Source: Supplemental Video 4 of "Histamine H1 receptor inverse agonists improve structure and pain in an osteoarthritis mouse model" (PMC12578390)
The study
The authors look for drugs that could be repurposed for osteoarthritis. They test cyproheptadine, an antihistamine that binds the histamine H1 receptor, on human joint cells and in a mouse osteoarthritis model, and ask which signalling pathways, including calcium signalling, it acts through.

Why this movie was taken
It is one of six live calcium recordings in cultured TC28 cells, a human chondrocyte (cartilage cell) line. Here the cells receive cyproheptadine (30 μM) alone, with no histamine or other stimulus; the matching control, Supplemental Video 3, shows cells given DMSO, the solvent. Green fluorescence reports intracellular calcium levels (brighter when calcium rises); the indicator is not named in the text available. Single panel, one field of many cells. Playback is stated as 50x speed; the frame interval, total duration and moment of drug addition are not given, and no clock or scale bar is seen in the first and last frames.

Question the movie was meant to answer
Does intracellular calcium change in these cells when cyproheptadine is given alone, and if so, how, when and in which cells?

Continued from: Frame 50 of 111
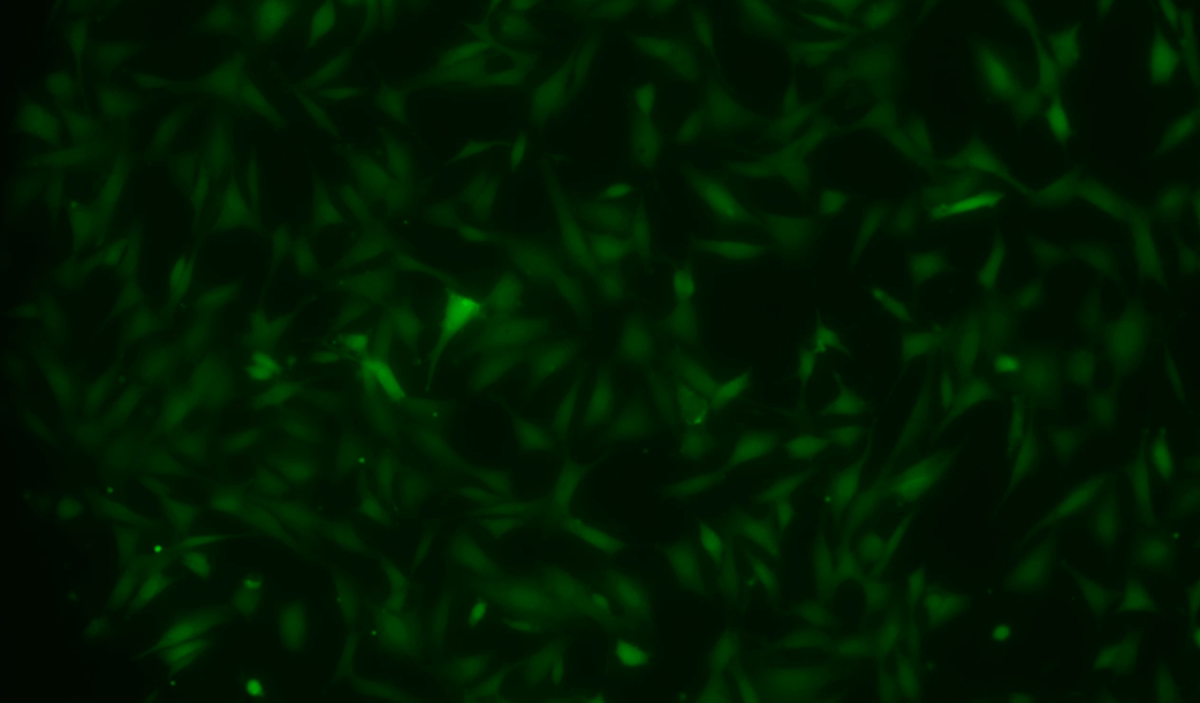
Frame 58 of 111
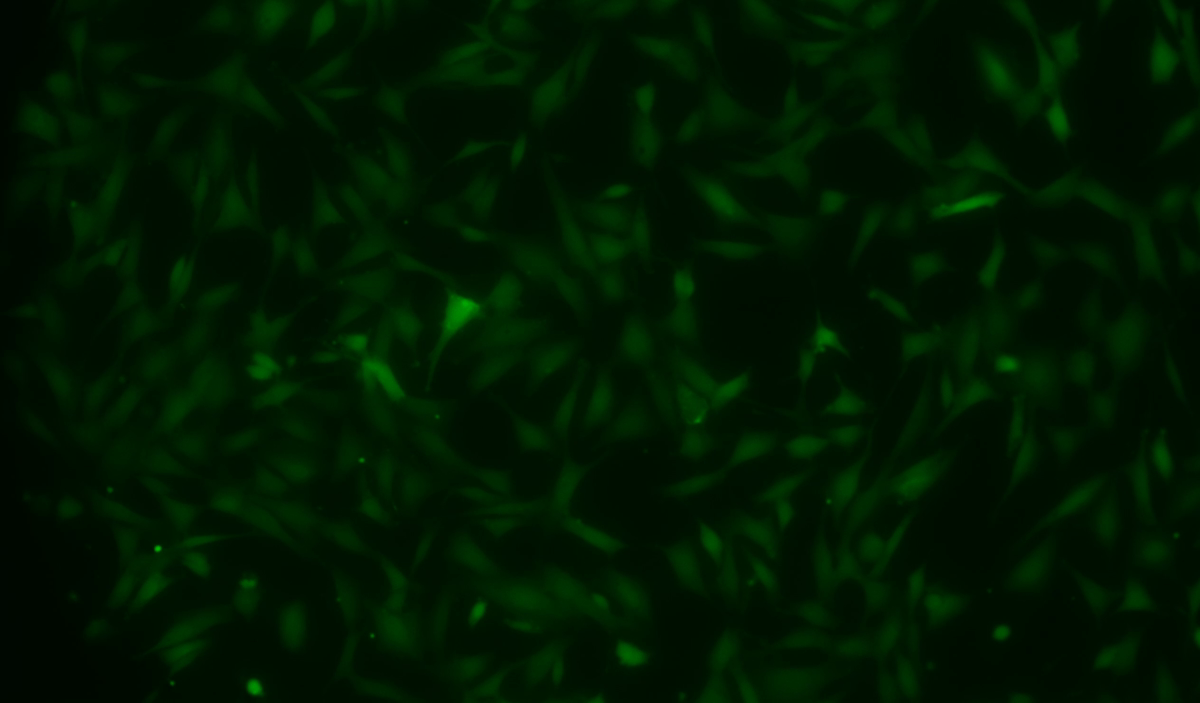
The chondrocytes go on clearing the shared rise: the typical cell falls from about 22% to about 11% above its level before the rise, and about half of the cells are now within 10% of it. The tailed cell and the lower arm of the Y-shaped pair also lose about 15% of their signal, so even the most persistent responders are now being drained.

Two single-cell pulses interrupt this fall. A small branched cell at the right edge of the central gap brightens through its body and along its processes at frames 52-54, then loses most of the gain by frame 58. Its outline hardly changes and the signal summed over the cell rises by about a quarter, so this is probably a calcium pulse rather than a contraction that merely thickens the cell body. The vacuolated upper-centre cell fires a second, smaller pulse at the same time and clears it by frame 58. Resting cells separate the two, so a link is not shown.

The slim cell bordering the gap dims along with the others, which needs no special damage. Nothing here indicates general cyproheptadine toxicity.

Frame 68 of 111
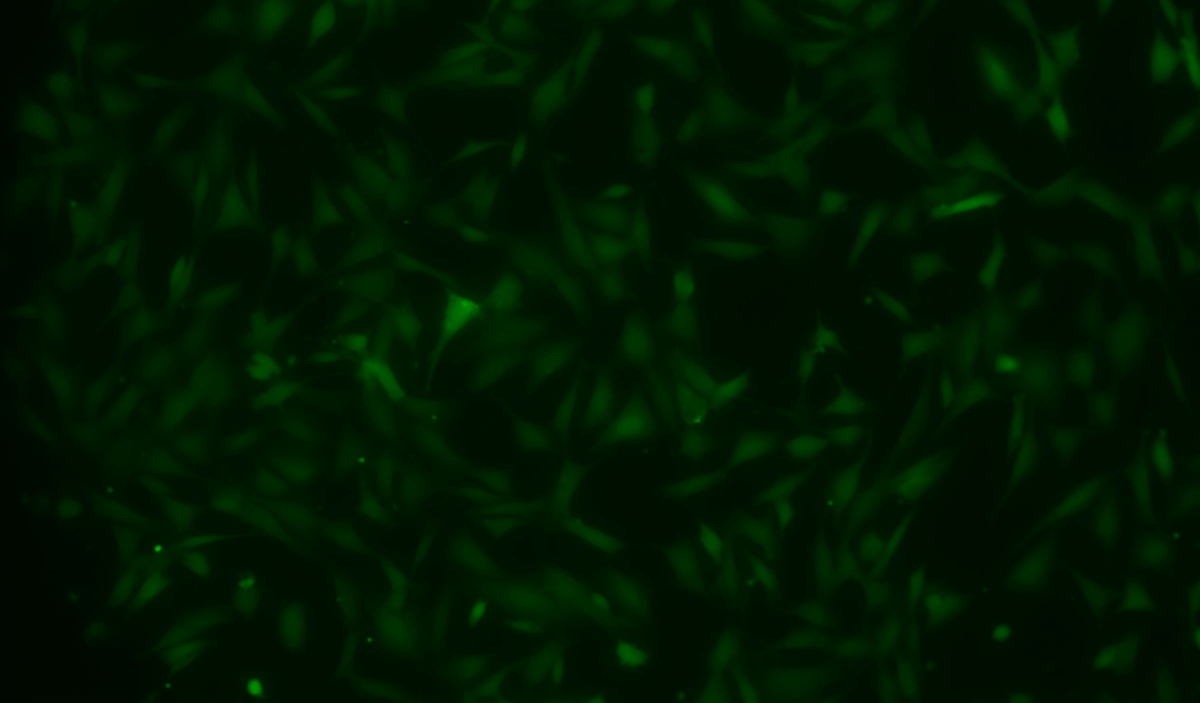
The shared calcium rise has nearly ended: by frame 68 the typical chondrocyte is back at its level before the rise, about fifty frames after the rise began. Its return without a second phase suggests that the source has run down or been matched by the pumps, although the drug is presumably still in the medium.

Single chondrocytes fire again against this falling background. A resting cell immediately left of the polygonal cell starts to rise at about frame 63, peaks near frame 66 and is still high at frame 68. The polygonal cell, long since near baseline, does not rise again, so this neighbour probably released its own stores rather than receiving calcium from it. At the far upper-right edge, an elongated cell also starts at about frame 63 and peaks at frames 66-68. The two are far too distant for a simple wave, so their common start is probably coincidence. A slim cell right of the central gap is modestly brighter by the end.

The small branched cell finishes clearing its pulse. The tailed cell loses almost a fifth of its signal in these ten frames, so its long plateau is now giving way.

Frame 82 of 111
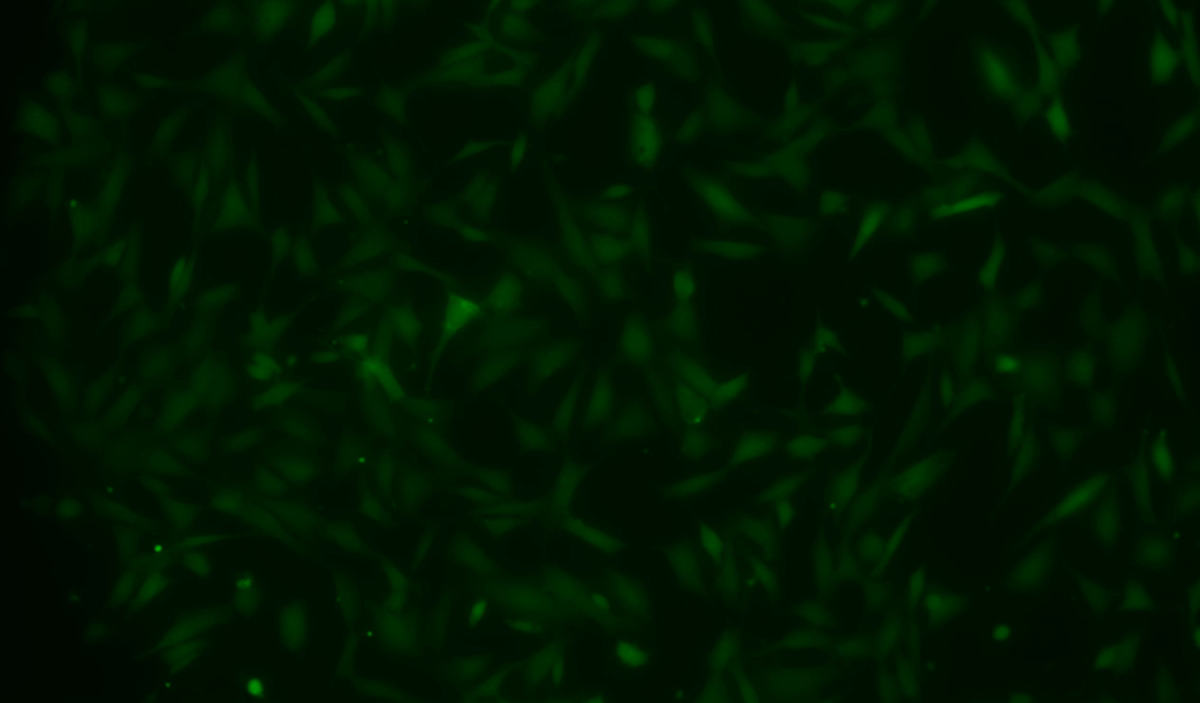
With the shared rise over, most chondrocytes sit at or a little below their earlier resting level, and only sporadic firing remains. The typical cell drifts down by a few per cent, much as in the DMSO recording, so mild bleaching is enough to explain that.

One cell now fires for a third time. The vacuolated upper-centre cell, after pulses near frames 36 and 53, climbs again from about frame 78 and is still rising at frame 82. It has therefore probably refilled its ER store and kept its release machinery working, which fits slow, irregular oscillation better than progressive calcium overload. Its dark spot stands out again with the bright cytosol.

The cell left of the polygonal cell is back to rest by about frame 78, and the far upper-right edge cell also dims. A slim cell bordering the central gap peaks near frames 72-73 and has lost about a third of its gain by frame 82. A spindle-shaped cell at lower right rises from about frame 78. These responders are too scattered for a single wave.

The tailed cell falls below 40% of its peak, far more than the bleaching seen in resting cells, so it is truly clearing calcium. Human chondrocytes in cartilage also show spontaneous calcium signals (PMC5719003).

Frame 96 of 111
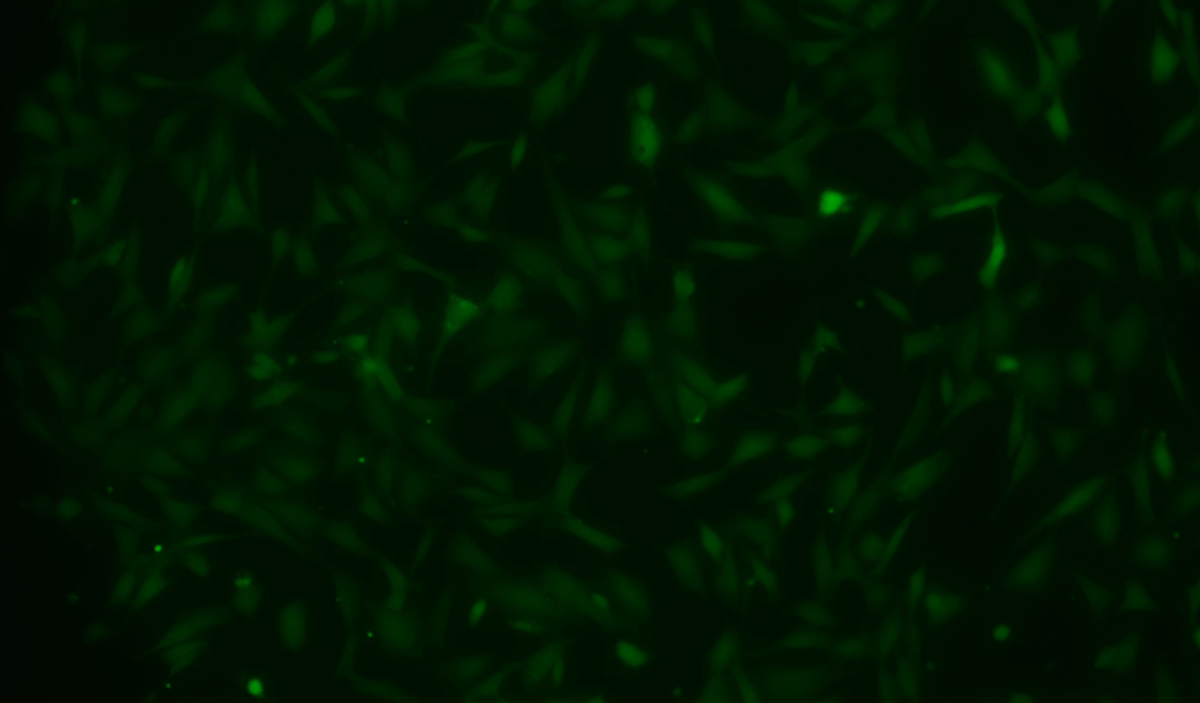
Two more chondrocytes raise their calcium, one after the other, late in the recording. A compact cell above the central gap begins to brighten at about frame 91, is intense by frame 94 and is still high at frame 96. Such a steep rise from a dim state fits ER store release that amplifies itself through IP3 receptors, probably with some entry. In a slim cell to the right of the gap, calcium then travels through the cell: its thin process lights first, at frame 95, and the near part of the body follows at frame 96 while the far end is still dim. The rise therefore starts at or near the tip of the process and spreads inward as an intracellular wave.

That tip touches an already bright elongated cell, which does not itself rise. A signal arriving at the contact, such as local ATP or IP3, is possible, but a store that releases most easily in the process would look the same.

The vacuolated cell's third pulse peaks near frames 85-86 and eases only partly, while a slim cell beside the compact responder clears its calcium. The tailed cell keeps falling, faster than bleaching of resting cells would explain. Most cells stay at rest.

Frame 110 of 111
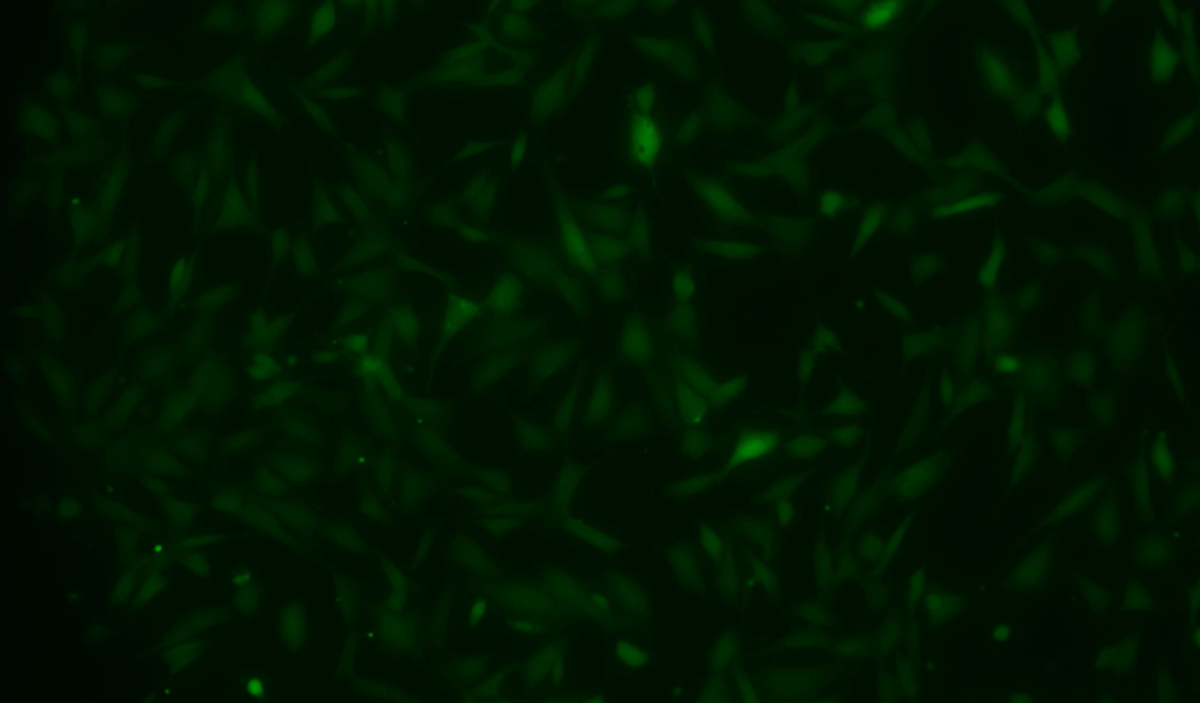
The chondrocytes are back to sporadic firing, with single cells releasing and clearing calcium on their own schedules. The compact cell above the central gap has lost about a third of its signal by frame 101 and keeps fading. The slim cell to its right fills with calcium to the far end of its body by frames 97-98, then declines in both body and process. Both rose faster than they fell, as expected when brief store release is followed by slower pumping and ER reuptake.

The vacuolated upper-centre cell rises again at frames 98-101, its fourth pulse, before the previous one had fully cleared, then starts to ease. Its intervals differ, so its oscillation is irregular; residual calcium may have sensitised its IP3 receptors. The spindle-shaped cell below and to the right of the polygonal cell, which fired near frames 10 and 40, fires a third time at frames 106-108, nearly as strongly as before, so its stores are still well filled.

By frame 108 a cell at the upper edge and, more weakly, a spindle-shaped cell left of the gap have also risen. They are well separated, with resting cells between. No second culture-wide rise follows the earlier one.

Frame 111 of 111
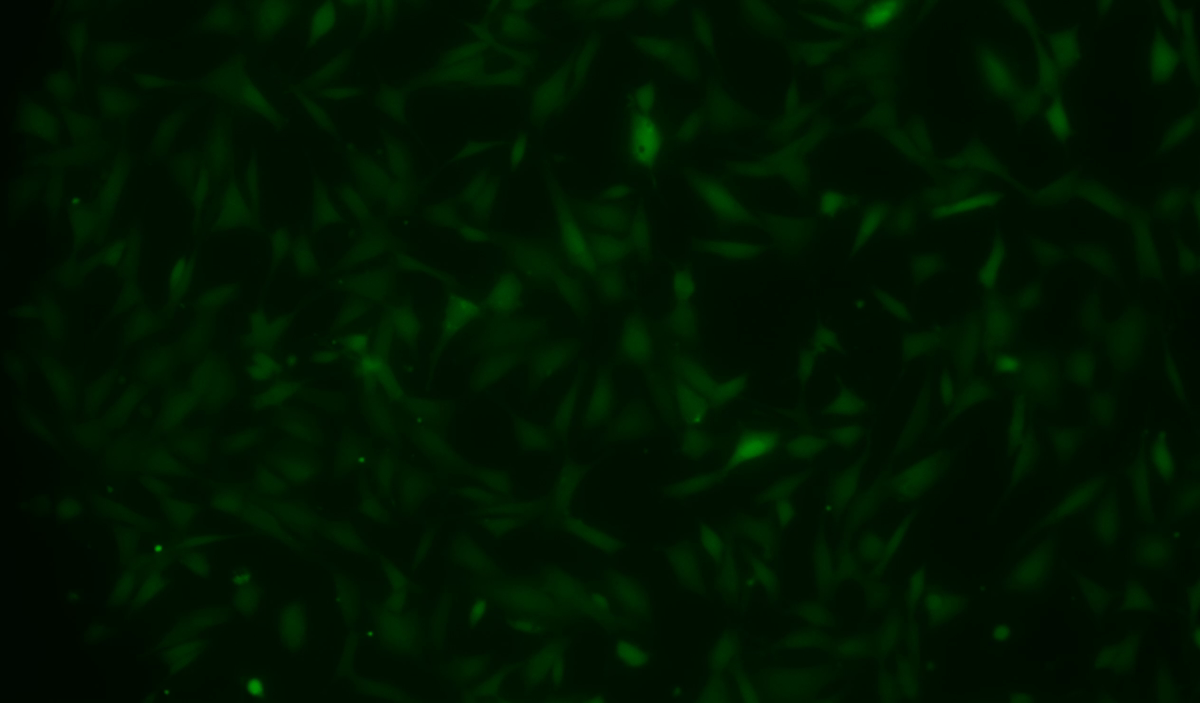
No chondrocyte starts a new calcium rise over this last single-frame step. The spindle-shaped cell near the polygonal cell and the vacuolated upper-centre cell each dim slightly, so both have passed their peaks and are clearing calcium. The responder at the upper edge is level or still creeping up. Because their recovery is cut off, these late rises cannot be classed as brief pulses or lasting plateaus.

The polygonal cell stays near rest with its edge specks still bright, which again fits dye-rich organelles or small blebs better than local calcium release. Most of the monolayer remains attached and dim. The culture therefore ends with calcium back at or slightly below its starting level: the shared rise was transient and left no general calcium overload or visible cell loss, and the repeat pulses show that store release still works in at least some cells.

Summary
Chondrocytes keep cytosolic calcium low with membrane pumps and ER reuptake; release from stores, usually followed by entry from outside, raises it. Two kinds of calcium signal appear here. First, a small minority of TC28 cells fire alone throughout: a tailed and a polygonal cell by frame 5, two neighbours of the polygonal cell by frame 15, and scattered others at about frames 28-54, 63-82 and 91-108. Second, almost the whole culture rises together. Loose cells are swept into view at frames 12-13, probably marking drug addition. From frames 16-17 resting cells brighten in all parts of the field; the typical cell is half-way up at about frame 22, peaks about 46% above its earlier level at frames 30-34, and is back by about frames 68-70. About 92% of 260 measured cells rise by more than 20%. The tailed cell stays high until about frame 50, then clears. The culture ends at or slightly below its starting level.

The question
Yes: calcium changes, and in nearly all cells. The main response is a slow, modest, transient and nearly synchronous rise that starts four or five frames after the likely addition. Fewer than about one in nine cells in the DMSO control pass the same threshold at this time and its typical cell dims slightly, so cyproheptadine is the likely cause, although this is one recording of each and the addition frame is inferred. The response is far smaller and slower than the roughly sixfold burst to histamine. Sporadic firing is present before the likely addition and is no more frequent than in DMSO (47 against 63 detected events in about 260 cells each, with a few drifting cells counted), so there is no sign that the drug causes it. The movie does not show which store or channel supplies the shared rise.

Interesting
1. The drug raises calcium by itself, yet in Supplemental Video 2 pretreated cells hardly respond to histamine, so H1 activation is an unlikely source. Pretreated cells also rise less to thapsigargin (about 1.35-fold against 3-fold), as if stores or entry were reduced. Lysosomal release, known for other cationic amphiphilic antihistamines (PMC9989825), ER leak or slowed ER pumping are possible. The rise is well supported, the source a guess. Test with H1-deficient cells, calcium-free medium, P2RX4 knockdown and an ER calcium sensor.

2. Some cells fire repeatedly: the vacuolated cell four times (near frames 36, 53, 86 and 101-104) and the cell below and to the right of the polygonal cell three times (near 10, 40 and 107). They fire during and after the shared rise, so they probably refill their stores. The repeats are clear. Test with SERCA or IP3-receptor inhibition.

3. In the slim cell right of the gap, calcium starts in the process touching another cell at frame 95 and sweeps through the body by frame 98. The direction is clear; a trigger at the contact is only possible. Test with apyrase, carbenoxolone and faster imaging.

